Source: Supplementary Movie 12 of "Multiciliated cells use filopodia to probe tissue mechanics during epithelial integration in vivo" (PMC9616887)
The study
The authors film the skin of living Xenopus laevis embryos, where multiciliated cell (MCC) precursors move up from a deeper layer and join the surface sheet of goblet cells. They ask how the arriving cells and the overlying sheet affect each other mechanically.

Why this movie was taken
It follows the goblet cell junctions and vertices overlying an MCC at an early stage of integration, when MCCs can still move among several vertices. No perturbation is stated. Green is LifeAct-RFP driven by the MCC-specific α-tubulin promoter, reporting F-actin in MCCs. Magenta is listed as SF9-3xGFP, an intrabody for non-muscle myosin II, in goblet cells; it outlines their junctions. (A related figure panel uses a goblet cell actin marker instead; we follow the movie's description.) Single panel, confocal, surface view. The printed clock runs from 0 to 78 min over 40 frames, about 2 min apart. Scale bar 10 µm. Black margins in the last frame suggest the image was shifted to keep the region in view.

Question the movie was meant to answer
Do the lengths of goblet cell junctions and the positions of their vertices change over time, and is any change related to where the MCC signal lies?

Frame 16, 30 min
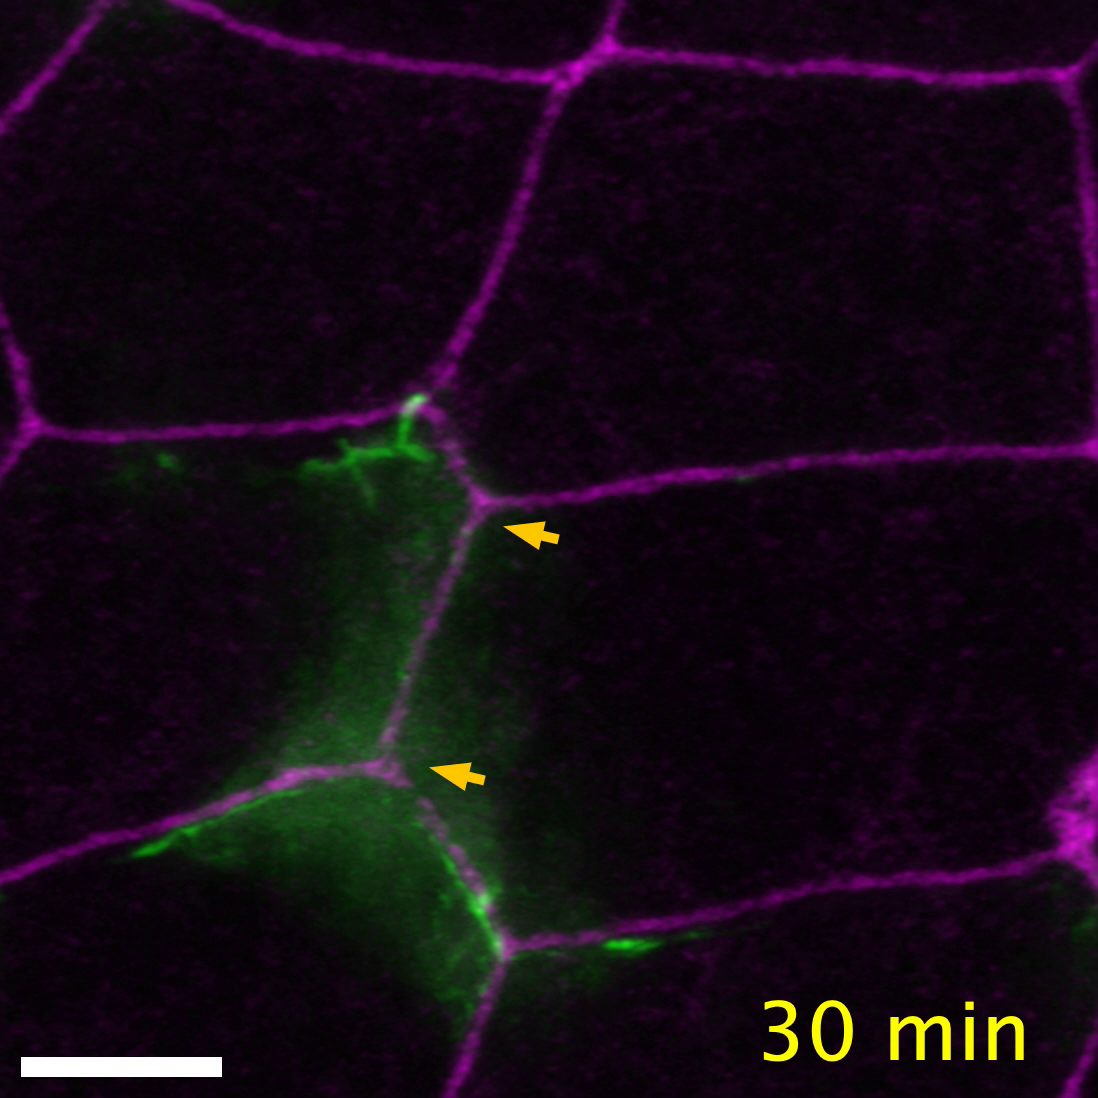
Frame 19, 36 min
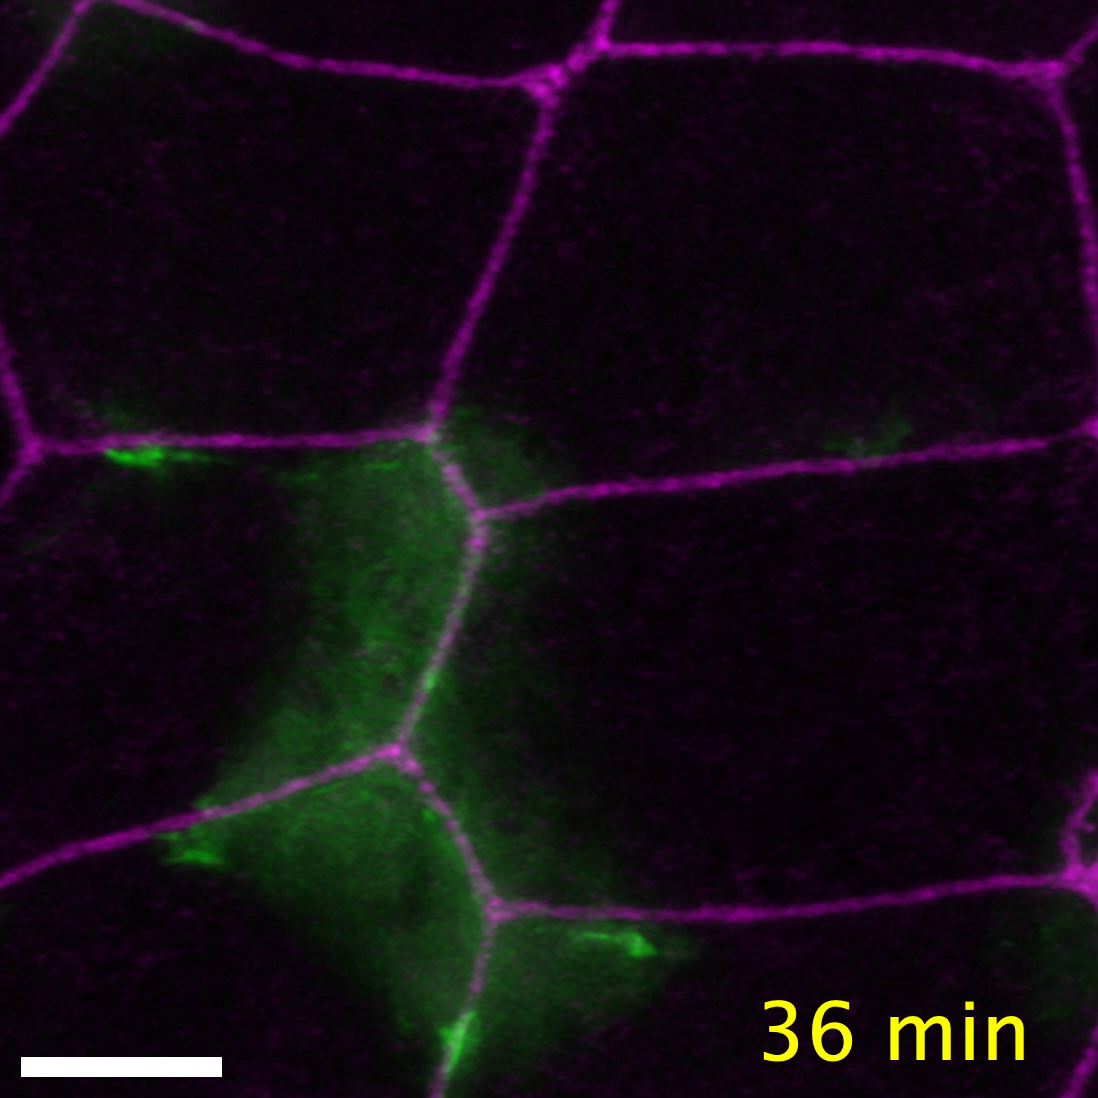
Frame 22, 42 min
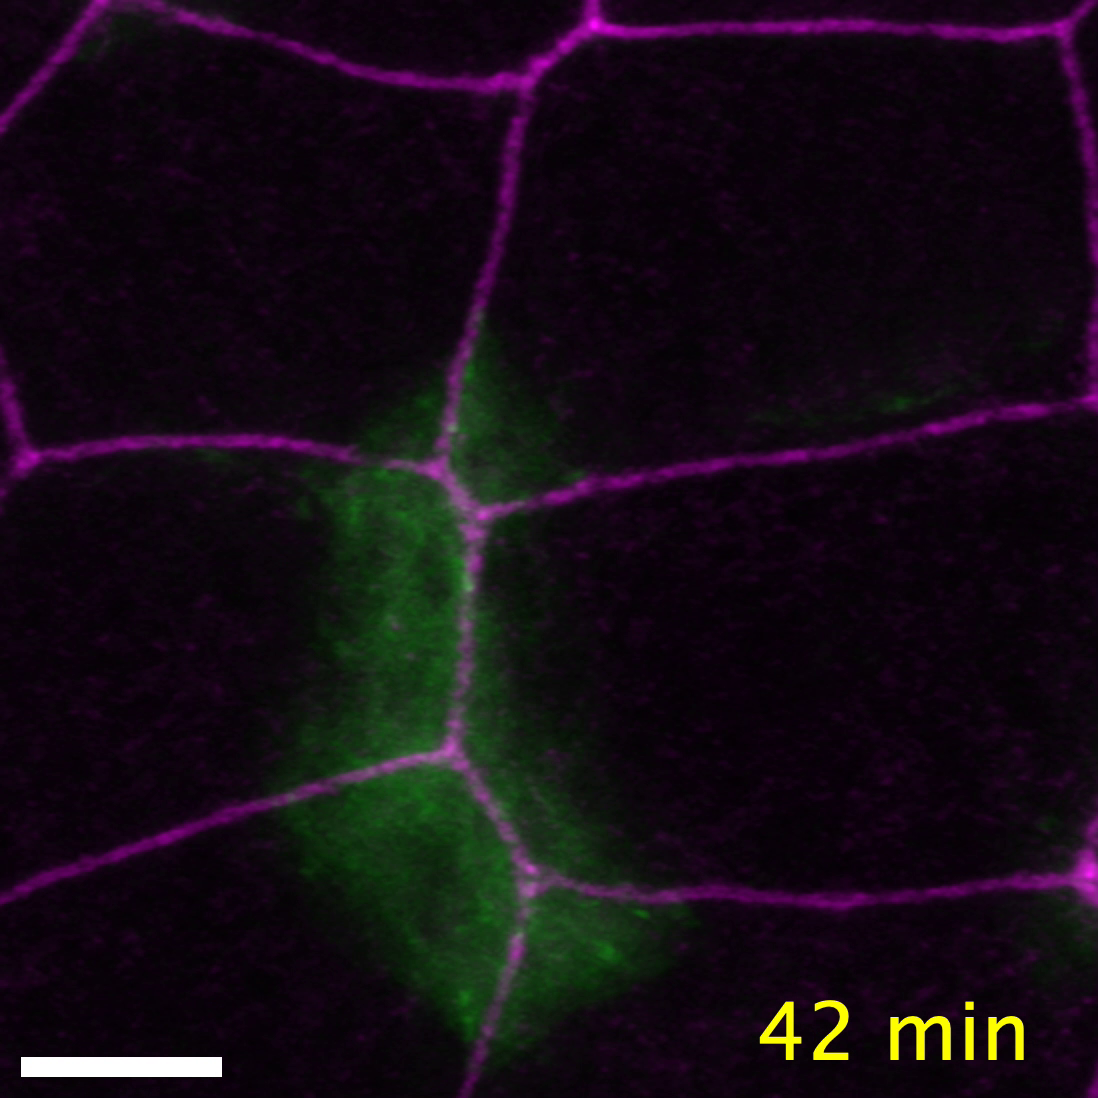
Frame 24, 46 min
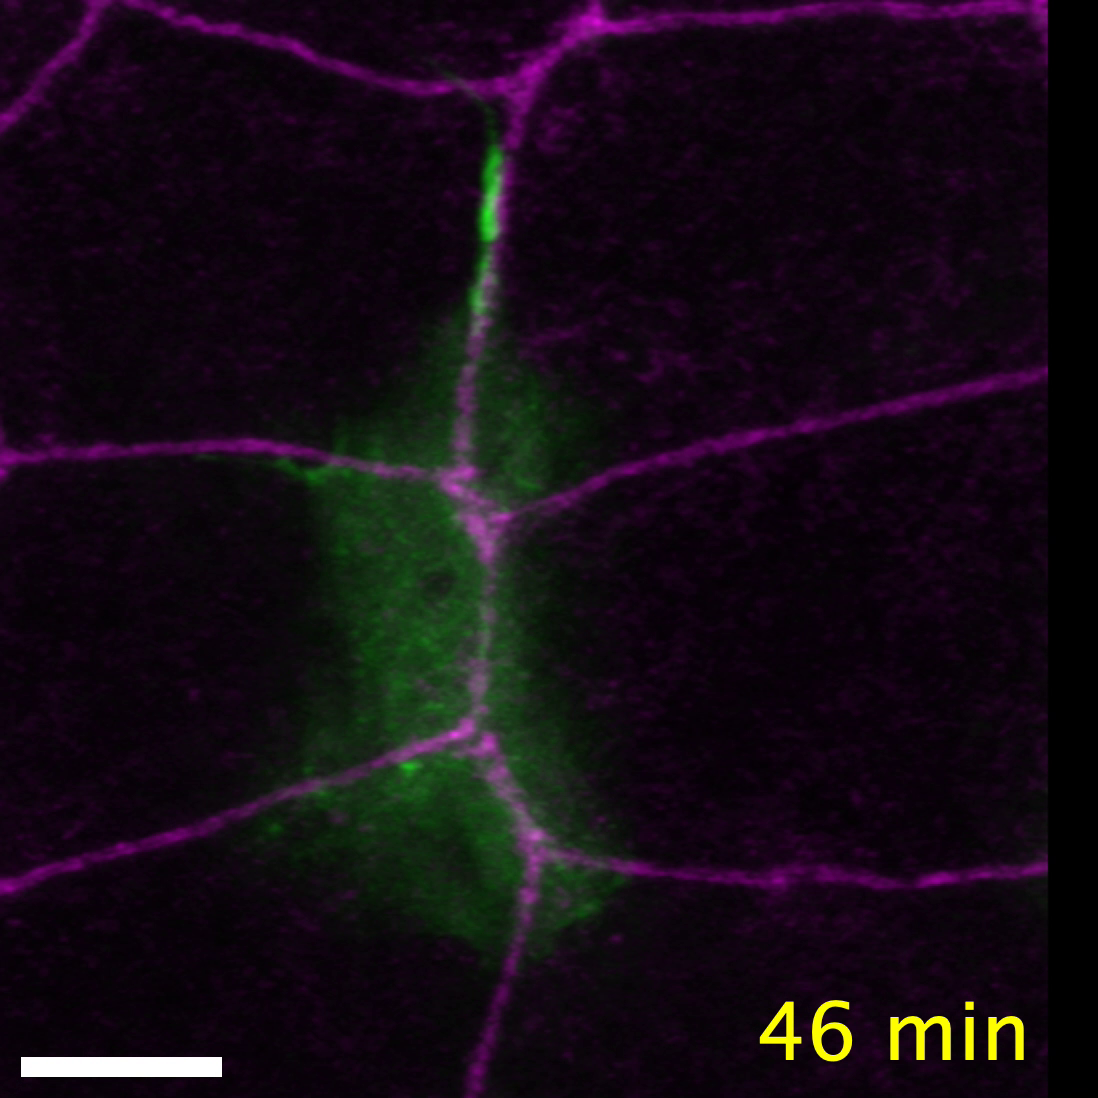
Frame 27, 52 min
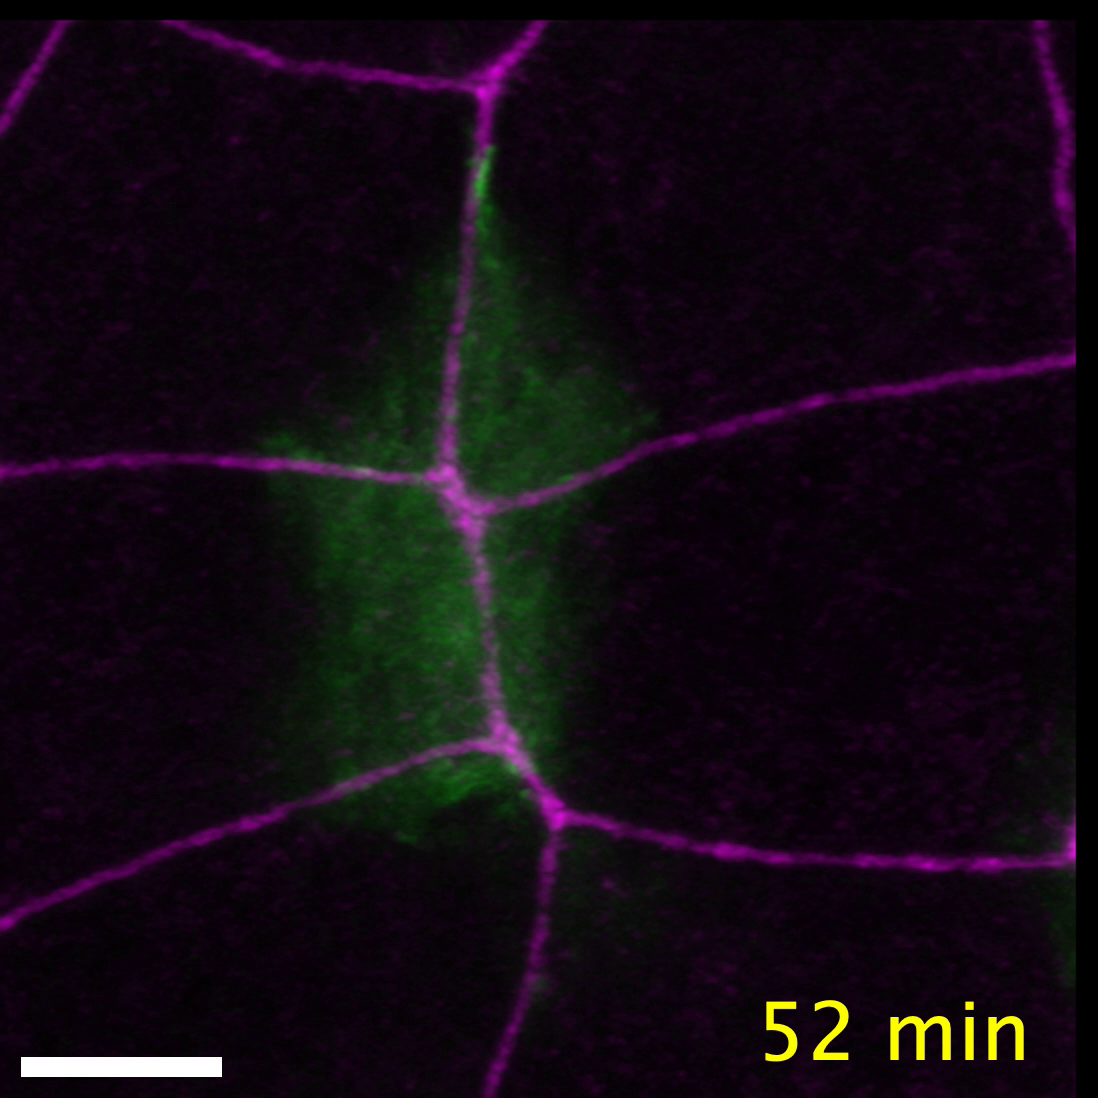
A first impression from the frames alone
Junctions above the MCC shorten, and two of them regrow in order as the MCC's trailing edge leaves. Seen: the three junctions shorten from about 30 to 46 min while LifeAct haze lies under all four of their vertices. The end junction then regrows from about 52 min, after the haze leaves it. The long one regrows from about 62-72 min, after the edge retreats past its vertex. The second junction stays short, still over the MCC. Inference: the regrowth order follows MCC occupancy, which suggests a local, reversible mechanical load from the MCC on the sheet. Against a simple version, the long junction also regrows at 48-50 min with the MCC still beneath it, and stretches at 74-78 min as MCC actin returns.

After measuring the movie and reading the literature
Skin junctions shorten, then regrow after cell leaves
In one film of frog embryo skin, three cell borders above a moving ciliated cell shorten, and the two whose ends it then leaves lengthen again one after the other; the paper already reports this release effect and plots it for one of the two, and the film alone does not prove the cause.

What this film cannot show comes first. It has no ablation, no depth view and no lasting MCC-free junctions, so the cause is untested here, and shift tests linking junction length to the multiciliated cell (MCC) are not significant (p = 0.08, 0.10 and 0.49).

The observation itself holds for one MCC in one embryo. MCCs rise beneath the Xenopus skin and touch the vertices of the goblet cell sheet. Five vertices were tracked through all frames. From 30 min, with MCC actin under V1 to V4, three of three junctions shorten: the second from 5.7 to 1.6 µm, the long one from 14.0 to 8.5, the end one from 12.1 to 6.4. Actin leaves V4 at 50-52 min and the end junction grows after 52. It leaves V3 at 58-60 min and the long junction grows from 62-64. The second junction, never uncovered, stays at about 2 µm. Thus two of two released junctions regrow, in order.

The reading of a local, reversible load is partly supported. Junctions shortened in 37 of 52 intervals with both ends covered, against 16 of 37 with neither. But the second junction also lost 2.2 µm at 0-12 min with no MCC signal at its ends, and the long one gained 5.9 µm at 0-22 min, as much as it later lost. Part of the end junction's early regrowth is exchange: at 52-56 min it gained 1.8 µm while the long one lost 3.1 and the whole path barely changed, so the still-covered V3 moved. A second MCC arrives at 62-64 min and may help to stretch the long junction. The idea that one held end makes a junction lengthen failed its test.

Among four other movies, one can test release. In Movie 13 the gap between a held and a freed vertex widens from about 3.4 to 9.6 µm, but over 20 min after the actin haze is gone, perhaps because strands persist. Movie 11 shows shortening without release, and Movie 15 no clear collapse under a myosin-impaired MCC.

The main result is the paper's own. It cites this movie for retraction after contact loss, plots the long junction and MCC actin throughout (Supp. Fig. 6g,h), pools five releases, and shows that reducing MCC myosin blunts shortening. What remains is the order along the chain and the carriage of V3, each seen once and expected from the authors' model.

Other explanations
1. Vertex carriage: V3, still covered, moves towards the MCC after V4 is freed, so early end-junction regrowth is partly length taken from the long one. For: 52-56 min, end +1.8, long -3.1, V0-V4 path -0.4. Against: after 56 min both grow while the path lengthens 39.7 to 44.8 µm. One event. About 55% as a contribution to the early phase; compatible with the best explanation.

2. A competing MCC pulls the freed vertices. For: LifeAct appears below V4 at 62-64 min, as the long junction grows; filaments lie near V3 at 68-76 min; the authors outline a competing MCC (Supp. Fig. 6g). Against: end regrowth starts about 10 min earlier. About 30% as contributor to late regrowth.

3. Goblet myosin drives the cycle. For: SF9 intensity falls with length, r = -0.90, -0.77, -0.67. Against: part may be crowding of signal; the paper finds MCC actin rises first. About 15% as initiator.

4. Spontaneous fluctuation or wider tissue deformation. For: -2.2 and +5.9 µm changes with little or no MCC signal; non-significant shift tests. Against: order matches release, 2 of 2. About 25%.

5. Artefact of drift, focus or bleaching. Against: lengths do not depend on image shift, junctions stay sharp. Below 3%.

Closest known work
Nearest: PMC9616887 (source; opened). Same: collapse over an MCC and regrowth on loss of vertex contact, in this movie. Left as new: only the order along the chain, and V3 carriage, each seen once.

PMC11500814 (opened). Vertex model in which collapsed junctions regrow or stall depending on tension remodelling. Differs: no cell pulling from below.

PMC6037471 (abstract only). Drosophila vertices move independently at the two ends of contracting junctions. Differs: no external cell.

PMC10247533 (abstract only). Rosettes and radial intercalation in mouse; abstract mentions no release and regrowth.

PMC5703647 (abstract only). Myosin-controlled junction length fluctuations; background for rivals 3 and 4.

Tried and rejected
The first submission proposed that one-end grip lengthens a junction; tested and withdrawn as a claim. "MCC below means shorter" fails: V0V1 has a net gain of 2.3 µm while the MCC spreads under it. Lagged correlations of length with LifeAct strengthen steadily to lags of 10-14 min; they reflect slow trends and are not used as evidence. First tracking run returned nothing, rewritten. A Boolean error in classifying intervals was corrected. V4 at 0, 8 and 10 min and V0 at 78 min were left out, at or beyond the image edge. My long-junction lengths are about 10-15% below the plotted ones (14.0 against about 15.5 µm at 30 min), similar in shape; chords against hand tracing, or scale, may explain it.

